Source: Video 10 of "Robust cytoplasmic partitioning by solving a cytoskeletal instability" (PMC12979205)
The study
The authors use cytoplasm from crushed Xenopus laevis (frog) eggs, live zebrafish and Drosophila embryos, and theory to study how microtubule asters (radial arrays of microtubules) divide the cytoplasm into compartments without membranes between them.

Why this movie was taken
It compares extracts in which microtubule nucleation or dynamics were altered. Green is fluorescently labelled tubulin, filmed by spinning disk confocal. Interphase arrest means the cell cycle is stopped, here with cycloheximide; cycling extract is not arrested. Four slides play in turn: (1) arrested extract with many beads coated with Aurora kinase A (AurkA) antibody, which act as artificial centrosomes and replace sperm nuclei, scale bar 50 µm; (2) fewer beads, arrested (left) and cycling (right); (3) arrested, beads plus Ran(Q69L), a constitutively active protein added to increase nucleation; (4) arrested extract with sperm, control (left) and with MCAK-Q710, a purified protein that alters microtubule dynamics (right), scale bar 500 µm. Time is printed in minutes; the first usable frame reads 0 and the last, on slide 4, reads 399. It is not stated whether the clock restarts on each slide.

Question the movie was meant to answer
How do the asters, and the borders between neighbouring asters, behave over time in each condition?

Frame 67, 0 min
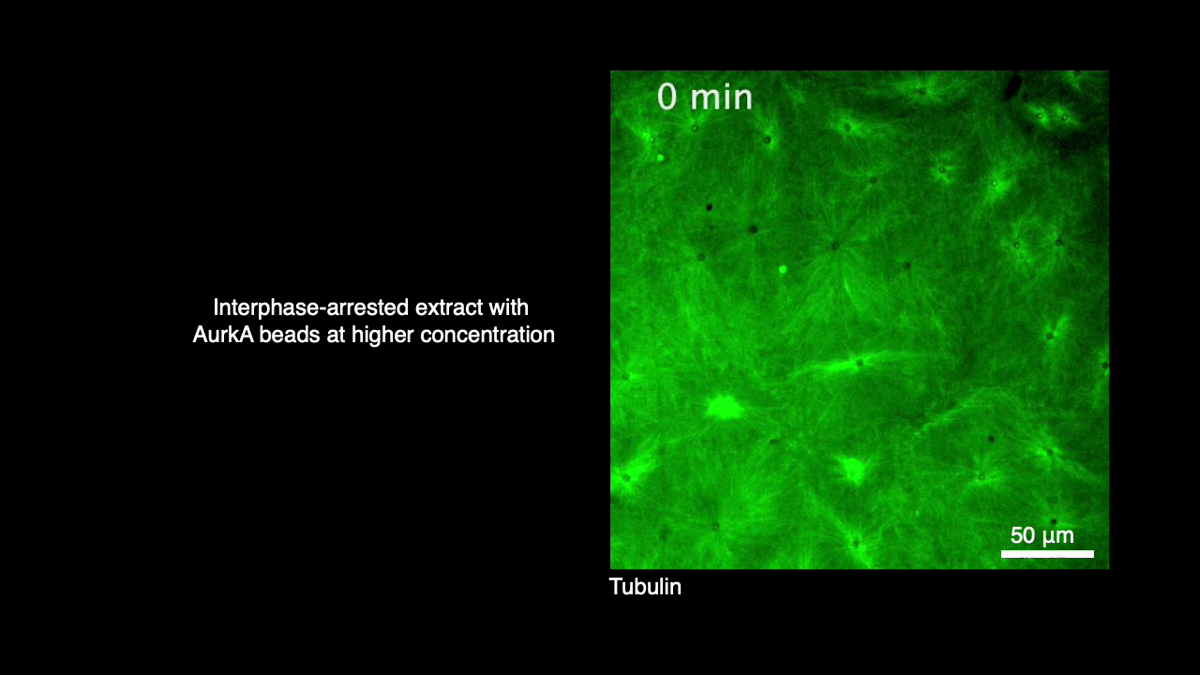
Crushed frog-egg cytoplasm keeps the tubulin, motors and regulators that build asters, but has no cell membranes to separate them. Here beads coated with AurkA antibody act as centrosomes: they recruit nucleating factors, and microtubules grow outward with their plus ends leading. In egg extracts generally, new microtubules also nucleate from existing ones, so an aster can keep expanding far from its centre. Where two asters meet, antiparallel microtubules overlap, and factors such as PRC1 and Kif4A can limit further growth and hold a border. Dynein can also move asters. Cycloheximide blocks cyclin synthesis, so mitosis cannot reset the pattern; the test is whether borders last on their own, or whether one aster invades or merges with another.

At clock zero the asters are already assembled and crowded. Many dark beads sit at the centres of radiating microtubules, often only some tens of micrometres apart, and tubulin polymer fills most of the space between them. The array is uneven: some beads carry broad, open asters, others short, dense tufts, and one has drawn its microtubules into a long two-sided bundle. Only some neighbours are separated by a dimmer zone, so continuous borders are hard to trace. The differences probably reflect unequal nucleation or local crowding, but one frame cannot show which asters are stable.

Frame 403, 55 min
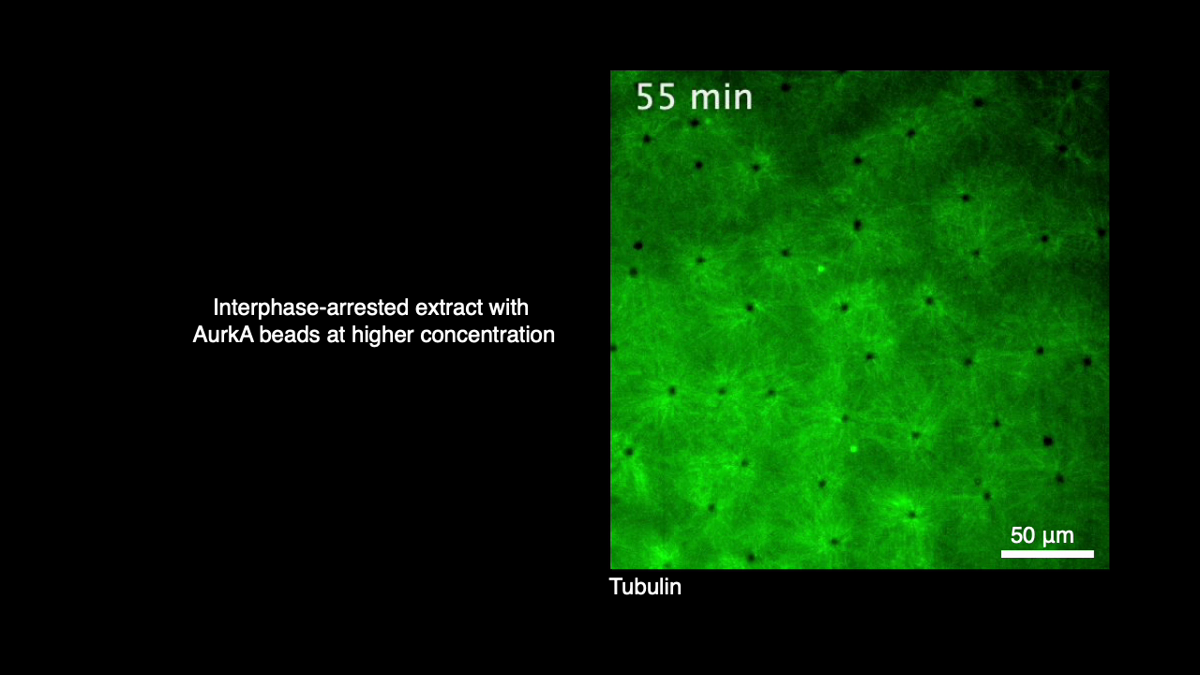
The asters even out rather than merge: an uneven array becomes a field of similar, regularly spaced asters, and no bead cluster forms in nearly an hour without mitosis. They do so in two steps. First, more beads gather dense tufts. The two-sided bundle shortens into a compact tuft by about 9 min, and tubulin close to the beads, compared with tubulin 15–20 µm away, rises until about 26 min, with dimmer gaps between the tufts. Then the tufts loosen into open radial arrays by about 38 min, and afterwards the layout shifts only slowly. Nearest beads now sit roughly 30 µm apart, and about twice as many are visible as at the start, probably carried in from beside or above the focal plane.

Early tufting followed by loosening fits strong nucleation at the beads, overtaken by polymer that grows and nucleates farther out. The even spacing suggests that neighbours push or pull on each other about equally, perhaps through dynein and microtubule overlap. Polymer still fills the gaps without sharp dark borders, so the frames show that the centres stay separate better than they show the borders themselves.

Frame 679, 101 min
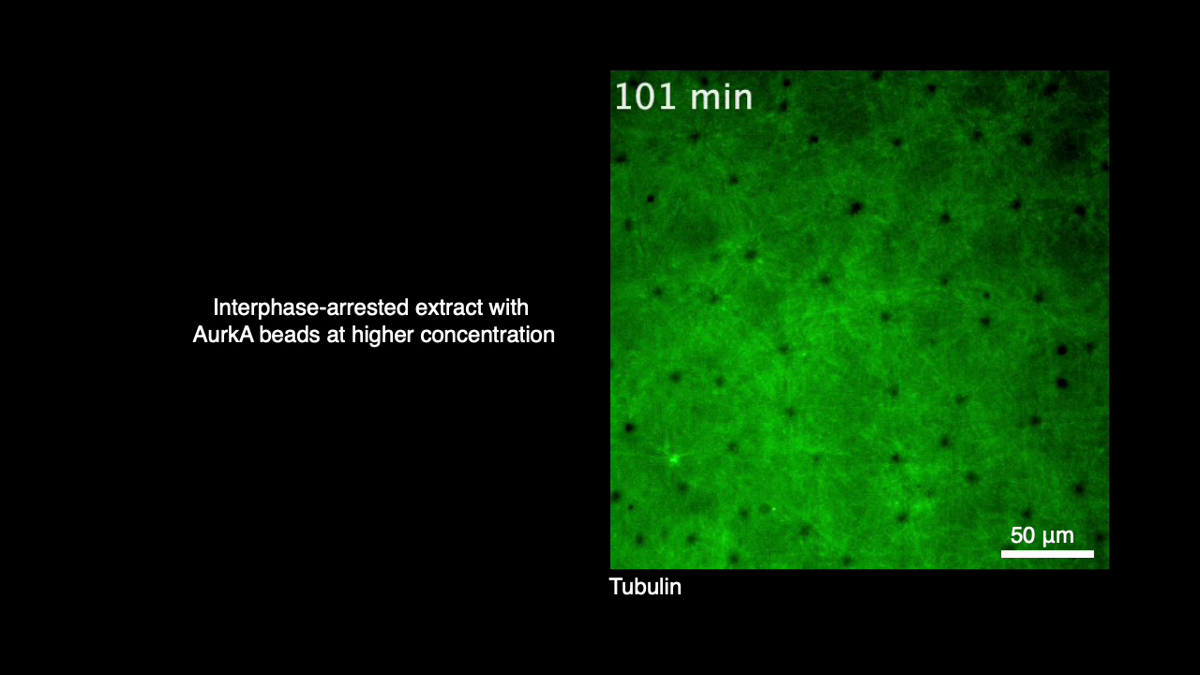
The bead centres still do not coalesce, but the state of the borders becomes harder to read. Until about 80 min many beads keep radial microtubules, and dimmer gaps still set off several asters where beads are sparser, although tubulin close to the beads slowly loses its excess over the surroundings. Between about 81 and 82 min most remaining halos and gaps give way in a single step to a nearly continuous microtubule mesh, which persists to 101 min. So sudden a change, with softer beads and a large dark inclusion vanishing in the same step, points to a shift of focal plane rather than to borders failing then. The beads drift and some enter or leave view, yet they stay dispersed, with no lasting clusters.

The slow earlier loss of bead halos is the more trustworthy biological change. It probably reflects weaker bead nucleation, release of minus ends, or continued nucleation out in the network. Fine radial microtubules still surround some beads at 88–95 min. At 101 min one bright focus radiates microtubules without an obvious bead, perhaps self-organised by dynein or seeded by a bead out of plane. These frames cannot tell whether intact borders still separate the centres or microtubules now interpenetrate.

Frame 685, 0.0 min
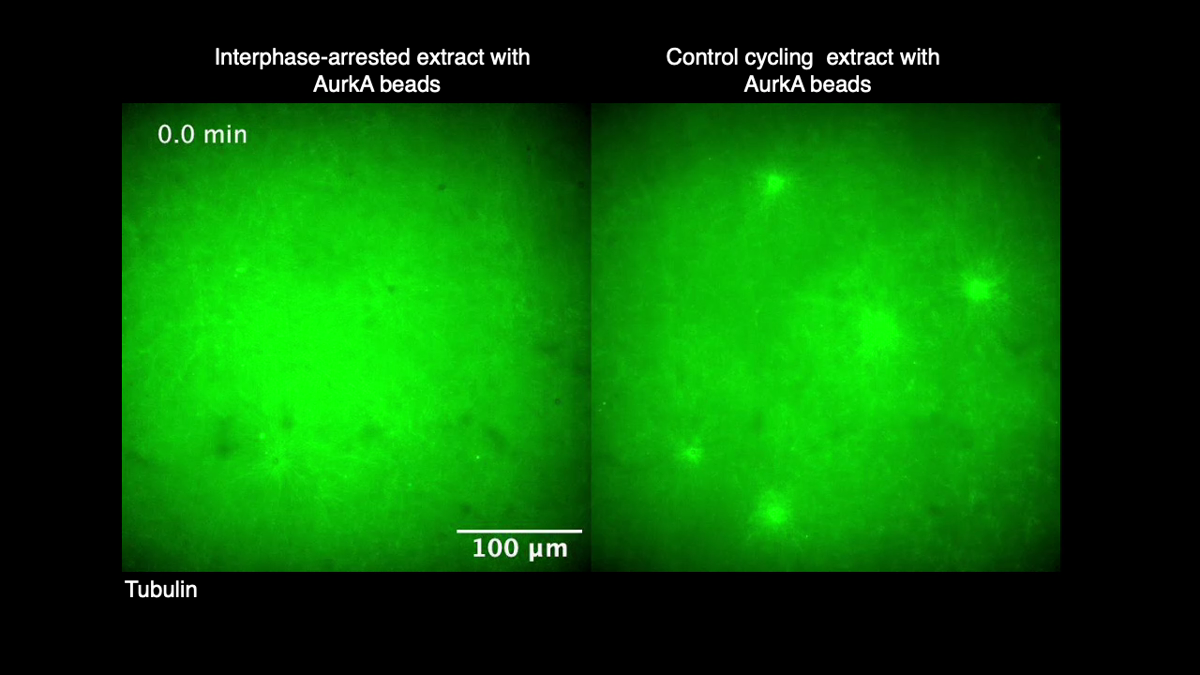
This is a new experiment with its own clock, so the difference from 101 min is not a change in the earlier asters. With fewer beads, each aster should have more room to grow before meeting a neighbour, a better setting for seeing borders form and fail.

The two extracts already differ at zero. In the arrested extract, one bead near the bottom sends out sparse, long microtubules that fade into the surrounding polymer tens of micrometres away, and no border is visible. In the cycling extract, five compact asters hold dense tubulin at their centres and short microtubules around them, and the nearest pairs sit about 80–90 µm apart, with dimmer cytoplasm between.

Short, dense asters could be newly growing interphase asters or mitotic ones, in which Cdk1 activity is known to shorten microtubules; one frame cannot tell which. The arrested aster has probably grown for longer, or nucleates less at its bead. The broad central glow there is partly uneven illumination, so it does not show where polymer is concentrated.

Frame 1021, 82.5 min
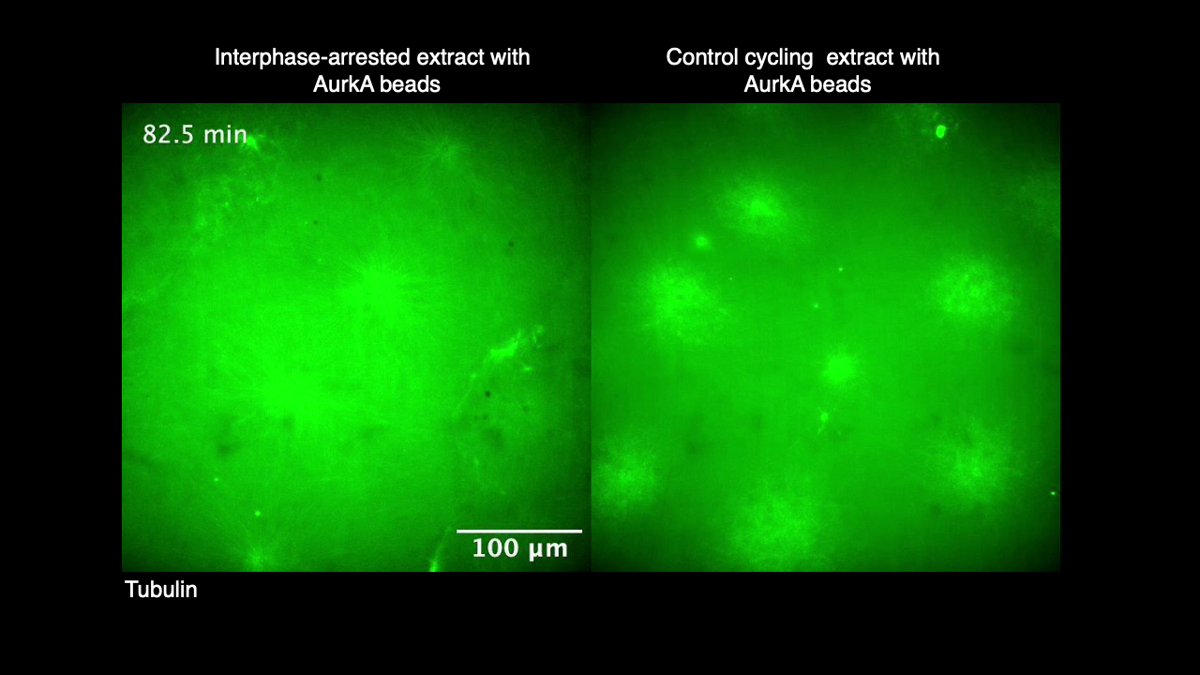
The cycling extract takes its asters apart and rebuilds them, while the arrested extract keeps its asters throughout. With cyclin synthesis intact, Cdk1 activity is probably rising and falling, changing bead nucleation and microtubule turnover. From about 10 min a granular microtubule mesh spreads across the cycling field from one side, reaching all of it within about 5 min, while the compact asters shrink to small foci. The mesh peaks near 17–20 min and is gone by 24 min, along with nearly all the asters. A change that crosses a whole field so fast fits a cell-cycle wave better than growth of any one aster. Long, sparse rays surround one bead at 40.5 min, alongside scattered short bundles. Dense asters return by 55.5 min, then spread into separate, mottled patches by 82.5 min. The largest widens by less than 1 µm/min in radius, far below the roughly 20 µm/min of interphase aster growth in egg extract (PMC5207775), so a mitotic-like state fits better, though tubulin alone cannot prove it.

In the arrested extract, the lower bead drifts outward without losing its rays, and further asters become visible. A curved, tubulin-rich strand appears by 21 min, shifts sideways and condenses into clumps; it may be bundled microtubules or aggregate, so it is not clearly a border.

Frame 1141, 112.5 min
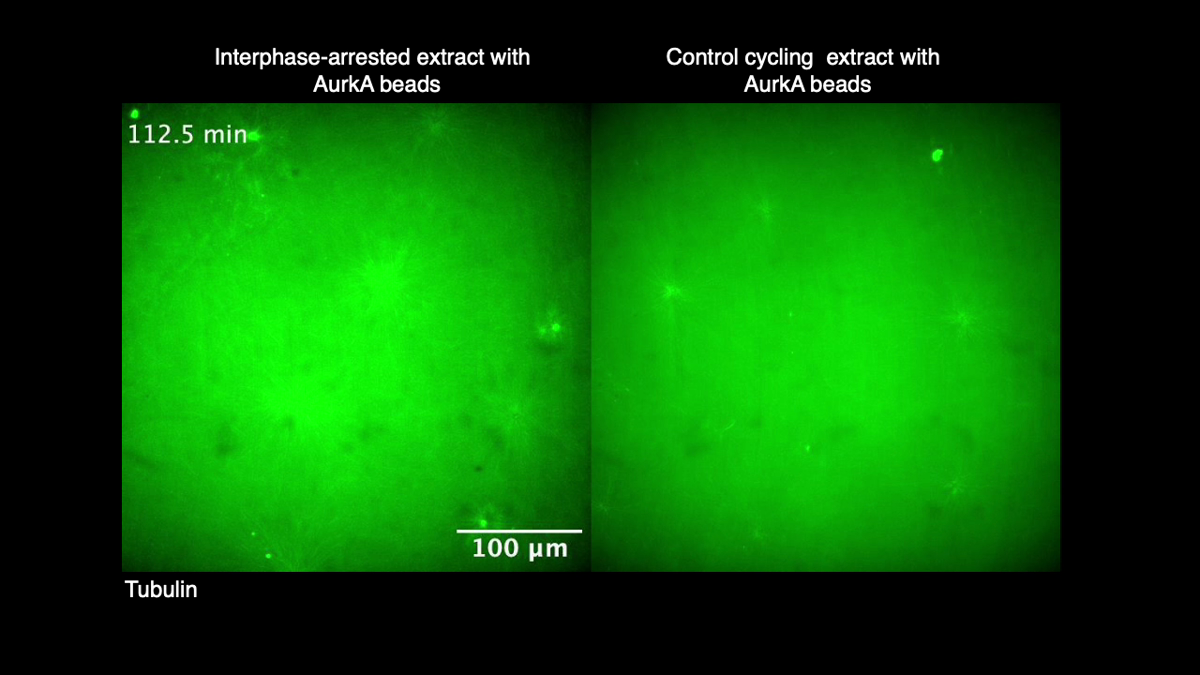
The cycling extract runs its asters through a second round of compaction and dispersal. The mottled patches loosen further to 88.5 min, then shrink to dense cores by 93–97.5 min. A granular mesh fills the cytoplasm between them at 99–100.5 min, as in the first round, about 80 min earlier. By 102 min the cores open into broad radial halos, whose half-maximum radii grow from about 25 to 35–40 µm in 3 min, while the centres dim. This growth, about ten times faster than the earlier widening, supports a mitotic-like state giving way to interphase as Cdk1 activity falls; in the study's cycling extract with sperm, compact bright arrays also give way to lane-bounded asters. Here, dimmer lanes briefly separate the halos at 103.5 min, possibly young borders, but by 108 min polymer looks almost even. Small asters with sparse rays, like those at 40.5 min, then appear near several old sites, so bead positions carry the layout across the cycle.

The arrested extract shows no such reset. Its two central asters stay roughly 115 µm apart without merging, though no sharp border is visible between them. The strand beside them breaks up and shrinks to compact clumps, behaving more like contracting bundles or aggregate than a border.

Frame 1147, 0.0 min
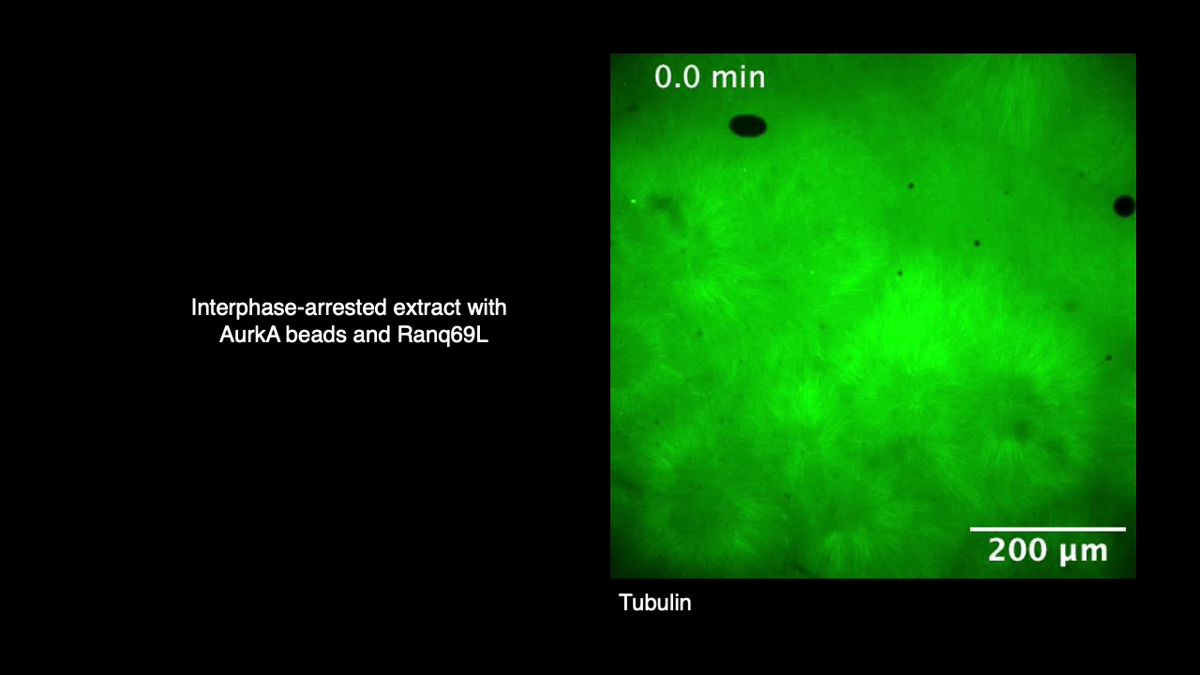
This is another new experiment, so nothing here continues from 112.5 min. The extract is again arrested, but Ran(Q69L), locked in its GTP-bound form, now raises nucleation. In Xenopus extracts, mainly in the mitotic setting, Ran frees factors such as TPX2 from importins and so promotes branching from existing microtubules through augmin (PMC10318467). If the same holds in interphase, more microtubules should be born out in the aster, not only at its bead.

The asters are compatible with that at zero, although no matched control is shown. They are broad, roughly 150–200 µm across, and packed with long, fibrous microtubules. Several have dim centres ringed by denser radial polymer, as if most polymer now lies away from the bead, although centres out of focus could look similar. Neighbouring asters abut, and the densest patches may be where their microtubules meet or overlap. No continuous dark border separates them. Whether that contact is stable, or lets one aster invade another, needs later frames.

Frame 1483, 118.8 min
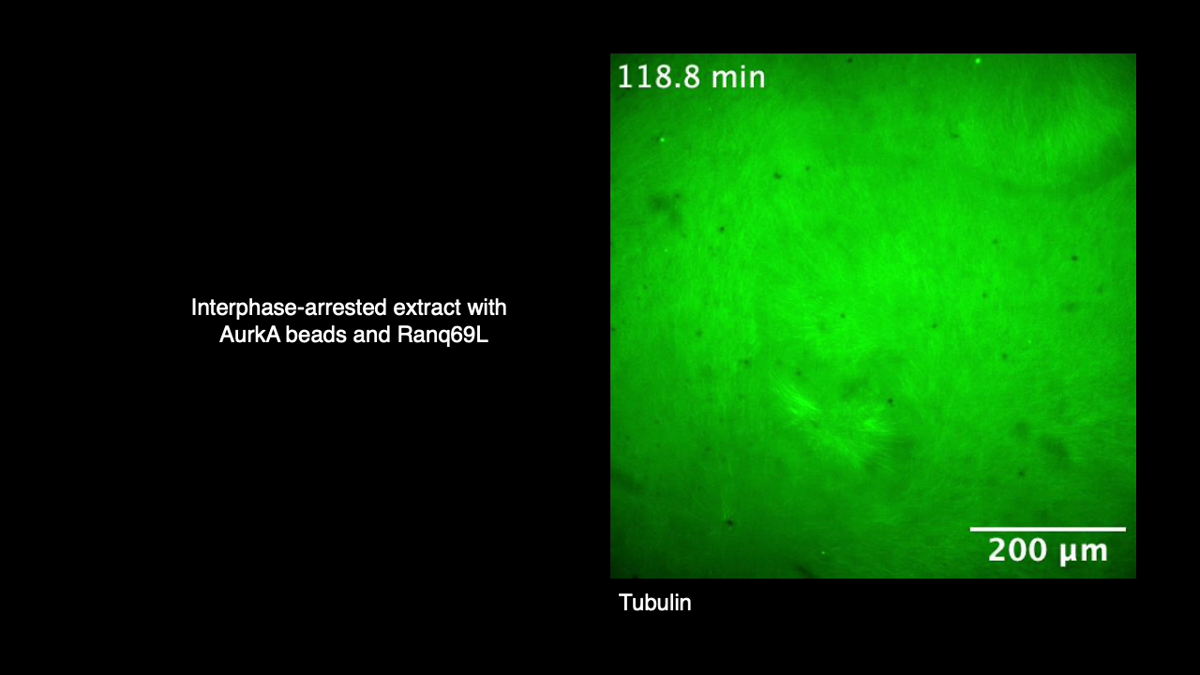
One aster grows at its neighbours' expense, so contact here does not hold a stable border. By 10.8 min the dense patch near the centre has become a crescent of radial microtubules around a focused centre, so it is better read as this aster's leading edge than as simple overlap with a neighbour. The edge then sweeps outward at roughly 1.5–2.5 µm/min on most of its front until 79 min, but stalls from about 54 min on the side facing a small aster, which keeps a focused, radiating centre from 36 to 97 min. Fixed dark marks stay put, so stage drift does not explain the advance. It is far slower than free aster growth in egg extract, as expected if the edge must displace or replace neighbouring polymer.

A dim lane outlines the edge at 79 min, and neighbouring microtubules bend along it. By 97 min much of it has filled in, and the small aster then fades. At 118.8 min a lane still marks the border with one far neighbour, and dense bundles have condensed since about 111 min near the former stalled boundary, within an otherwise nearly even network.

Ran-driven branching probably lets a slightly larger aster outgrow others, although dynein-driven flow could also move the boundary; without a matched control, Ran's role is inferred.

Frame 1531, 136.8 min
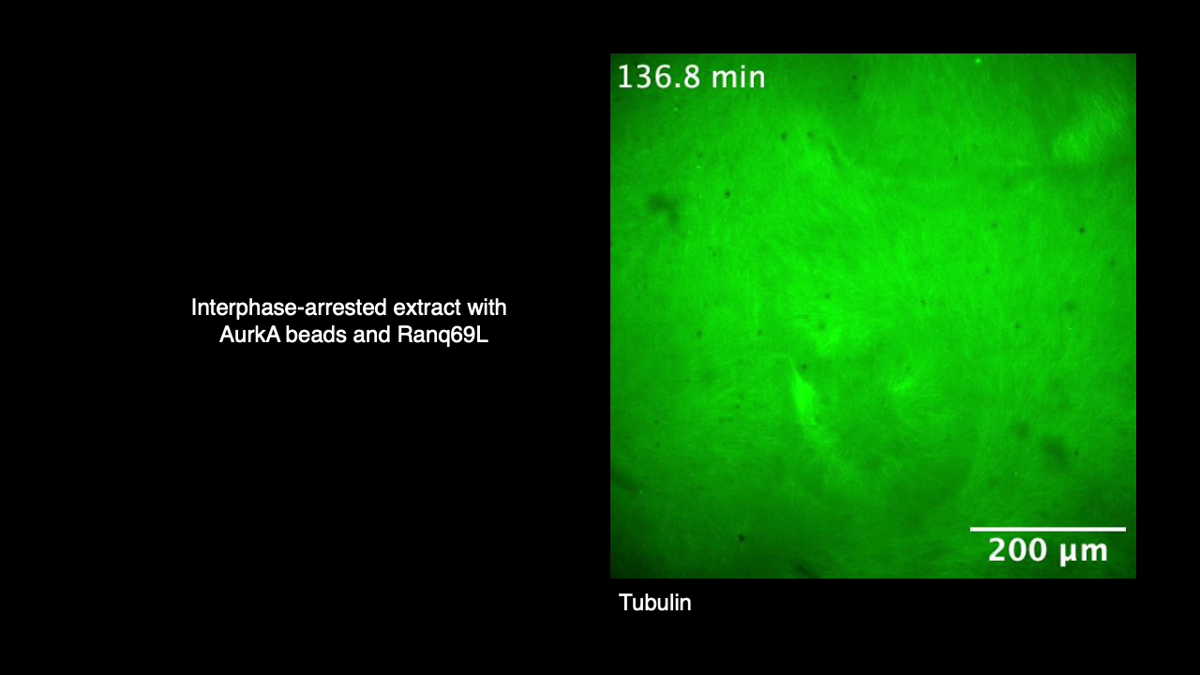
The network does not settle into uniformity. The bundles left near the invading aster's old stalled boundary now form a small ring, with radial microtubules fringing its rim by 122.4 min, and this ring opens outward. A dim lane ahead of the rim advances from about 80 to 155 µm from the ring's centre between 118.8 and 136.8 min, roughly 4 µm/min, faster than the earlier invasion. By 136.8 min it makes a smooth dim crescent like a compartment border. The bright rim behind it moves only a few tens of micrometres and fades to a small tuft inside the widened interior. Another aster may be expanding here, or a hollow may be opening as polymer flows outward or loses microtubules at its centre; no bead is resolved to decide between them.

The ring's opposite side stays nearly in place, turning and tightening into a wedge with a pointed tip. That fits bundling or compression where microtubules are pulled or pushed together, perhaps by dynein or crosslinkers. In a far neighbour, polymer also condenses into a compact patch, while the curved dim lane beside it persists.

Invasion therefore blurs some boundaries while new ones form.

